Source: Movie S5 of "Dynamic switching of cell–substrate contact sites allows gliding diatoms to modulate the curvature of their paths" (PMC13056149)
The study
The authors film single cells of Craspedostauros australis, a raphid pennate diatom with a rigid silica wall, gliding on coverslips in artificial seawater. They track position, speed, path shape and the orientation of the long axis relative to the direction of travel, and compare these with the geometry of the raphes (slits in the wall through which adhesive strands are secreted).

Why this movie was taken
It shows part of the path of one untreated cell, with the front and back of the cell tracked individually. The raw microscopy data were 2×2 binned, contrast-inverted and made binary, so the cell should appear bright on dark; there is no fluorescent marker. The coloured lines (cyan and magenta) are software tracks of the two ends; which colour is which end is not stated. Single panel; printed clock 0 to 230 s, 231 frames, about 1 s apart. Scale bar 30 µm. Objective (probably 4× brightfield) and coverslip coating (probably hydrophobic) are not stated for this movie.

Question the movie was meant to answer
How do the paths of the two ends of the cell compare with each other as it glides?

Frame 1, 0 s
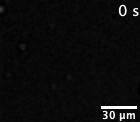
Craspedostauros australis is a single-celled pennate diatom that crawls without changing shape, because a rigid silica wall encloses it. In raphid diatoms generally, each raphe-bearing valve has slits running along its long axis. The cell secretes adhesive mucilage strands through them onto the surface, and two actin bundles lie beneath the membrane along the raphe. In the prevailing model, myosins on these bundles pull membrane-linked strands rearward, so the anchored cell slides forward; the direction can reverse, so either end can lead.

Because the wall cannot bend, the two tips are the ends of a nearly fixed rod, and comparing their paths shows how that rod is steered. If the raphe guides the cell like a rail, the rear should retrace much of the front's path; if traction is concentrated near one end, the other could swing more widely or cut corners. Tracking the tips separately tests this, although the motors and strands themselves are unlabelled and unseen.

At 0 s no diatom is recognisable and no tip track has begun. The few faint spots are only about 5 µm across, too small and dim to be a whole cell. The cell is probably still outside the field, so its speed, heading and leading end cannot yet be judged.

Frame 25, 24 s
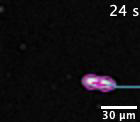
The diatom is now gliding along its own long axis, and for most of this interval its rear follows almost the same line as its front. As suspected at 0 s, the cell was outside the field. Its tip enters at about 2 s, it is fully in view by about 16 s, and it advances steadily at roughly 2 µm/s, without pausing or reversing. Such smooth progress suggests that many motors and strands share the load, with detaching anchors continually replaced.

The two end tracks merge into one straight line behind the cell, as expected if traction along the raphe guides the rigid, roughly 30 µm cell like a rail. From about 17 s the front veers gently aside, tilting the axis by some 10° by 24 s, when the rear has only just begun to leave the old line. The front therefore appears to initiate this turn, perhaps following raphe curvature or uneven adhesion. Whether the rear will retrace it remains open. The two-lobed outline may partly reflect tracking markers rather than anatomy.

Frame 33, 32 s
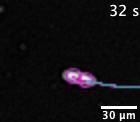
The rear of the diatom has now entered the turn and follows the front's path closely, which answers for this bend the question left open at 24 s. The rear, which began to leave the old straight line at about 22 s, bends away where the front did, and the two tracks still form a single trail, diverging by no more than about a micrometre. The small steps in that trail are probably pixel-limited tracking rather than sideways jumps.

The cell keeps gliding at about 2 µm/s with no pause, and its axis, now tilted by roughly 15°, stays close to its direction of travel. Little sideways slip fits strands pulling along the raphe while adhesion resists lateral drift, so the rigid wall swings gradually into the new heading. Whether traction is concentrated at the front or spread along the raphe cannot be told, because this gentle bend would look much the same either way.

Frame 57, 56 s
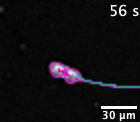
The diatom has slowed sharply while still turning, so forward drive and steering are partly separable. Its front advances only about 13 µm in 24 s, an average near 0.5 µm/s against about 2 µm/s before. Most of the drop comes by 36 s, followed by a crawl of about 0.3 µm/s until 48 s and a modest, uneven recovery, with no clear reversal. Fewer engaged motors, opposing pulls along the raphe, or rear strands that detach slowly could each explain this; the movie cannot separate them.

The long axis now tilts by roughly 20–25°. Between 52 and 56 s the front shifts sideways at least as much as it advances, while the rear barely moves, so the rigid cell probably pivots about an anchor nearer its rear. The exposed tracks still form one trail, showing the rear keeping to the established curve. Whether it will also follow this latest swing of the front is not yet visible.

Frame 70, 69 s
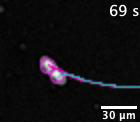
The diatom has changed from gliding along its raphe to pivoting, and its rear no longer sits on the path laid by its front. It first advanced in a burst near 2 µm/s until about 60 s, so the motility machinery could still deliver full speed after the crawl. It then nearly stalled until 65 s, with its axis tilted by roughly 30°. By 69 s the tilt is about 45°, although the front has gained only a few micrometres.

During this pivot the rear swings sideways toward the outside of the turn, leaving the front's earlier trail along the cell's flank and the rear tip several micrometres off it. Probably the rear strands have let go or become slack while adhesion persists nearer the front or middle, giving the rigid wall a hinge. That contrasts with the rear anchor I inferred at 56 s, so the hinge may shift. Retracing held for the gentle bend, but may fail when turning outpaces advance; whether the tracks stay apart is still open.

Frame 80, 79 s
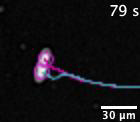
The diatom is now spinning on a hinge near its front, and its two ends trace clearly different paths, settling the question left open at 69 s. The long axis turns roughly 60°, from about 45° to past a right angle to the original heading. The turn comes in bursts, with most of it before 71 s and after 76 s. The rear tip sweeps some 20 µm around the outside, while the front tip shifts under 10 µm, strengthening the case for a forward anchor and a loosely held rear.

Viscous drag would stop a coasting cell almost instantly, so something must keep supplying torque. Probably a few strands near the front pull off-axis, perhaps along a curved raphe end; flow pushing a loose rear is less likely but not excluded. The tracks now enclose a loop several micrometres wide. They end about 12 µm apart, inside the tips, so they understate the rear's swing.

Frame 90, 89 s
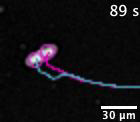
The diatom keeps pivoting but loses momentum in the turn, and it is now travelling partly broadside, with its two ends moving side by side instead of in file. The long axis rotates about 45° further, to roughly 150° from the original heading. The rotation slows from about 7–8°/s at first to only 1–2°/s by 89 s.

The former rear sweeps about 18 µm and the front about 8–9 µm, so the hinge still lies toward the front. However, the whole cell also drifts several micrometres, which weakens my idea of one fixed forward anchor. Probably a few front strands yield or slide along the raphe while the wall turns around them, with too little rear adhesion to resist sideways slip. The slowing could mean that the driving strands are detaching, or that new rear contacts are adding drag.

The former rear now points roughly along the old heading. Which end leads next will show whether the cell has turned back or reversed polarity.

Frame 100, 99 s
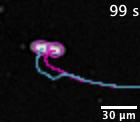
The diatom stalls in its turn, then resumes it and swings through about 190°, so its original front now faces back toward where it entered. Rotation all but stops until about 92 s, although the cell still creeps, then accelerates to roughly 6–7°/s. The slowing I noted at 89 s was therefore a lull, not the end of the drive. Such bursts probably reflect a rear strand holding and then releasing, or front motors engaging intermittently; neither is visible.

The rear tip sweeps about 16 µm and the front tip about 7–8 µm, so the two ends draw nested arcs with the rear outermost. The cell body also shifts by some 8 µm, partly in the direction the front now points. This suggests that the same end is pulling the rigid cell around, favouring a turn over a polarity reversal. Sustained gliding with that end ahead, and the rear falling back into line, would confirm it.

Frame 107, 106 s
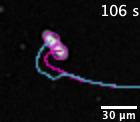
The diatom swings past a U-turn and keeps spinning in the same sense, so the straight escape I was looking for at 99 s has not happened. Its long axis turns about 40° more, to roughly 230° from the original heading, at a fairly steady 6°/s. The front now points obliquely back toward the cell's own earlier path.

The rear tip sweeps about 16 µm and the front tip about 7 µm, while the front's tracked point, set inside the tip, moves only about 4 µm. The hinge therefore remains in the front half, and the cell's centre drifts about 7 µm, slightly more sideways than lengthwise. The lengthwise part is still toward the original front, at about 0.6 µm/s as in the preceding intervals, so there is no sign of a polarity reversal.

Such persistent one-way rotation makes random tugging unlikely. Probably motors at the front keep pulling off-axis, perhaps because the engaged raphe segment is curved or lies off the midline, while few strands hold the rear.

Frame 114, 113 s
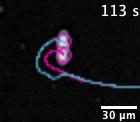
The diatom keeps spinning on its front half and is now about three-quarters of the way round, at roughly 270° from its original heading. Its long axis turns about 40° in 7 s, close to the previous rate. The rear tip sweeps about 16 µm and the front tip about 7 µm, so the ends still draw nested arcs.

A steady flow would swing a loose rear downstream and stop there, so this continued turn makes that explanation unlikely. A passively towed rear would also tend to cut inside the bend. Here it swings outside, so motors near the front are probably levering the rigid wall around while weak rear adhesion lets that end slip.

The cell's centre also moves about 6–7 µm, split almost evenly between sideways and forward. Its forward component stays near 0.6 µm/s, as in the preceding intervals, and the front's path hooks in the direction it points. Pulling along the raphe therefore probably never stopped during the spin; it is only slower than in straight gliding. The front tip lies within about 10 µm of the cell's old path.

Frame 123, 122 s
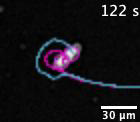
The diatom keeps circling in the same sense and is now about 40° short of a full turn, with no straight escape and no switch of leading end. Its long axis rotates roughly 50° in 9 s, mostly at 5–6°/s. The rear tip sweeps about 19 µm around the outside while the front tip moves about 7 µm, so the two ends are drawing nested loops, the front's roughly half as wide as the rear's.

The cell's centre also shifts some 8 µm, more sideways than lengthwise. Its lengthwise advance is about 0.5 µm/s, similar to that in earlier parts of the spin. Probably the front motors keep hauling along the raphe at a steady, reduced rate while the off-axis pull turns the rigid wall and the rear slips.

The front half now overlaps the path it laid earlier without an obvious halt. Mucilage left there might alter adhesion, but no such effect is visible yet.

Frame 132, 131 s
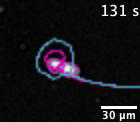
The diatom has now completed a full turn without escaping: its long axis is roughly 20° past the original heading, close to the tilt it had before pivoting. Rotation adds about 60° in 9 s, at about 6–7°/s. The rear tip sweeps some 23 µm while the front tip shifts about 8 µm, so the hinge remains in the front half.

The rear's loop has swung back to the incoming trail and is about 30 µm wide, against roughly 17 µm for the front's. The roughly circular loops suggest that drive and turning torque stayed coupled, probably through a persistently off-axis pull near the front with a slipping rear. The cell's centre moves about 9 µm, again more sideways than lengthwise; its lengthwise speed, 0.5–0.6 µm/s, has hardly changed through the lap, as expected of a steady pull at the front.

With its axis again nearly along its approach path, the cell could reattach its rear and glide away; continued spinning would mean alignment alone does not restore raphe-guided motion.

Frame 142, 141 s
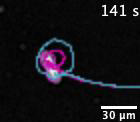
The diatom has started a second lap in the same sense, so swinging back into line with its approach path did not restore gliding along the raphe, the test I set at 131 s. Its long axis turns about 50° more, to roughly 70° from the original heading, faster until about 136 s and then more slowly. The rear tip sweeps some 20 µm and the front tip about 8 µm, so the hinge stays in the front half.

The front half advances about 6 µm, roughly along the direction it points midway through the turn, so forward pulling probably continues while the rear slips. The rear crosses the incoming trail and comes close to the loop it drew on the first lap. Such repeatability favours a lasting bias, perhaps a curved raphe segment in use at the front, over strands attaching at random. A local patch that holds the front could also do this; since the front itself circles, one fixed anchor point is unlikely.

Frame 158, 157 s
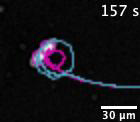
The diatom keeps turning in the same sense on its second lap, but a larger share of its motion is now along its own axis. The axis rotates about 60° in 16 s, to roughly 130° from the original heading, at around 4°/s against the earlier 5–7°/s. The rear tip sweeps some 25 µm and the front tip about 11 µm. The cell's centre shifts some 13 µm, somewhat more lengthwise than sideways, so forward pulling is clearer than in most of the first lap, yet still well below the initial 2 µm/s.

The rear's second path runs near its first but crosses it, straying by several micrometres, as expected if that end slips rather than runs on a fixed rail. Persistent off-axis traction near the front probably continues, while slightly more rear grip or better-aligned pulling could explain the slower turn. Neither is visible, and the cell has not yet straightened or switched leading end.

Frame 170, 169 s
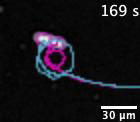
The diatom passes the halfway point of its second lap with the same end leading, so the slower turning at 157 s was temporary and did not mark a return to straight gliding. Its long axis rotates about 65–70° in 12 s, to roughly 200° from the original heading, at a fairly even 5–6°/s. The rear tip sweeps some 20 µm and the front tip about 10 µm, while the cell's centre moves about 10 µm, split roughly evenly between lengthwise and sideways.

The front's newest track now runs a few micrometres outside its first loop, so the turning centre appears to have shifted. That weakens the idea of a sticky patch fixing the front in place and better fits a turning bias carried by the cell itself. Probably front motors keep pulling off-axis, perhaps along a curved raphe segment, while new strands continually replace old ones and the rear slips outward.

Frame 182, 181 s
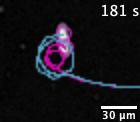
The diatom is nearing three-quarters of its second lap, still turning in the same sense with the same end leading, but the turn is uneven. Its long axis rotates about 65°, to roughly 260° from the original heading. It slows to about 3°/s between 173 and 176 s, swings some 27° in the next 3 s, then continues at about 5–6°/s without a full stop. It passed this orientation about 70 s earlier, so the mean rate is still near 5°/s. A steady average built from slow spells and bursts could reflect rear strands holding and then releasing against a sustained front pull, though motors engaging intermittently could do the same.

The rear tip sweeps some 25 µm and the front tip about 10 µm. On this side both ends' new arcs lie up to about 5 µm outside their first ones, displaced together, which supports a shift of the whole turning circle. The front's arc is now converging on its first loop, so the drift is modest, as expected if the cell carries the bias and imperfect grip lets the circle wander.

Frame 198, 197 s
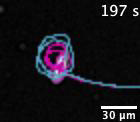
The diatom has switched from pivoting back to gliding along its own axis, with its original front still leading, so the turning bias I thought lasting can be overridden within seconds. Until about 186 s it still turns slowly and the rear completes its outward swing. The cell then moves lengthwise, carrying its front some 20 µm in 11 s, close to its initial 2 µm/s. Its axis turns only about 20–25° in all, to roughly 285° from the original heading, and the front tip pushes across the incoming trail to the outer edge of the rear's loops.

The rear abandons its circular path and runs down an almost straight line inside its first-lap arc, close behind the front. Probably rear strands have gripped again, so pulls along the raphe align and resist sideways slip; loss of the front's off-axis pull could do the same. A fixed raphe curve alone cannot explain circling that stops. Whether this escape lasts is not yet clear.

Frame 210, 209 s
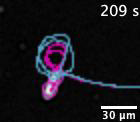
The diatom holds its escape, gliding out of its own loops with the original front still leading and the rear being drawn after it. The front tip advances about 15 µm in 12 s, near 2 µm/s until 201 s and then roughly 1 µm/s. The axis turns only about 15° more, in the same sense, to roughly 300° from the original heading. That is little more than 1°/s, against 5–6°/s while circling, and travel stays close to the axis.

Forward drive therefore halves without the cell returning to pivoting, so slowing alone does not set off a spin, even though the earlier crawl preceded one. Probably enough strands still grip along the raphe to resist sideways slip, while fewer motors pull or some strands drag. The exposed rear track lies a few micrometres to the outside of the front's exit path and seems to converge on it, but the body hides the join, so renewed retracing is likely rather than shown.

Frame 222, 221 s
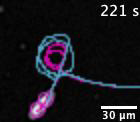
The diatom is gliding away with its original front still leading, and its rear now retraces the front's exit path, as I could only call likely at 209 s. As the body clears the crossing with the incoming trail, the two tracks emerge behind it as essentially one gently curved line, where separate loops remain from the circling.

The front tip advances about 20 µm in 12 s, starting near 1 µm/s and then moving unevenly at around 2 µm/s, so the slowdown was temporary. The axis turns only 10–15° more in the same sense, to roughly 310°, and travel stays close to it.

Probably more motors are pulling in concert and enough strands grip along the raphe to stop the rear slipping outward. The residual curve suggests a weak turning bias persists, perhaps from raphe shape, but is no longer strong enough to cause spinning. Thus the same rigid cell, with the same end leading, can produce overlapping or separate tip paths, so raphe shape alone probably does not set which.

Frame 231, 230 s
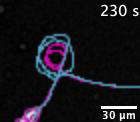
The diatom leaves the field still gliding along its axis, and its rear follows the front's path through one more bend in the turning sense it has kept since the start. The front passes out of view from about 222 s, but the rear advances some 15–17 µm in 9 s, close to 2 µm/s, with no stall or reversal. The axis turns about 15° by 228 s, to roughly 320–325°, and is then too cropped to measure well.

Behind the cell, the two tracks stay within about a micrometre, the rear's slightly outside the front's. A weak turning bias with little outward slip could explain this: probably motors pull along the raphe while rear strands hold.

Across the movie, the tip paths nearly coincide during gliding, straight or gently curved, and separate into nested loops when turning outpaces advance. The same end led throughout. The switch therefore probably lies in which strands grip and pull, but one unlabelled cell cannot show whether a different raphe segment came into use.

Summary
*Craspedostauros australis* glides as a rigid rod. In the prevailing model, myosins on actin bundles beneath the raphes pull adhesive strands rearward, driving the cell forward (PMC11420354); none of these parts is visible here. The cell entered at about 2 s and glided along its axis at about 2 µm/s, with its rear retracing the front's straight path and then a gentle bend. It slowed to a crawl between about 36 and 48 s, swung sideways, recovered briefly near 60 s, then began pivoting. From about 65 to 186 s it turned in one sense, averaging about 5°/s, with its rear swinging widely around its front half. Its centre meanwhile kept advancing front-first at roughly 0.5–0.9 µm/s. The first full turn was complete by 131 s and the second about three-quarters done when lengthwise gliding resumed at about 186 s. The same end still led as the cell left the field from about 222 s. Probably strands gripping along both halves of the raphe keep the rear in file, whereas traction confined mainly to the front lets the rear slip, or lift off and swing outward.

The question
The end paths nearly coincide during gliding but separate during tight turning. Before about 60 s and on the way out (221–230 s), the rear stays within about a micrometre of the front's path. The frames at 79, 122 and 169 s show separation: the rear draws loops about 30 µm wide around front loops of roughly 17 µm. The rear swings outside rather than cutting the corner, so it is not simply towed. The movie answers the path comparison clearly for this cell, with front and rear identified from its direction of entry. The tracked points lie inside the tips, so true tip separation is understated. It answers the cause only partly, because raphes and strands are unseen.

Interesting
1. The cell kept one turning sense through some 600° of pivoting, and its exit bent the same way. This could reflect a curved or off-midline raphe segment in use. Persistence is clear; the cause is uncertain from one cell. Handedness could be scored in many cells from a known viewing side, then compared with electron microscopy of each cell's raphes.

2. Pivoting gave way to gliding within seconds at about 186 s, with the same end leading. The switch is clear; regained rear contact is a likely but unseen cause. In another cell of this species, filmed by interference reflection in the same study (Movie S7), loops were drawn while only the leading half touched the coverslip, and straight gliding returned within seconds of the trailing half landing again. Loss of an off-axis front pull remains possible here. Contact imaging together with end tracking in many cells, ideally with labelled myosin, could separate these, as could changing coverslip adhesiveness.

3. Rotation sometimes paused and then burst: it almost stopped at about 88–92 s, then ran at 6–7°/s by 96 s. This could be rear strands sticking and releasing, or motors engaging intermittently. In other cells of this species, myosins in the two halves can move in opposing directions, mostly when gliding is slow or changing direction (PMC11420354), so a tug between halves is also possible. The bursts are clear; their cause is not. Faster, sharper imaging with partial myosin inhibition or altered surface adhesion could test this.

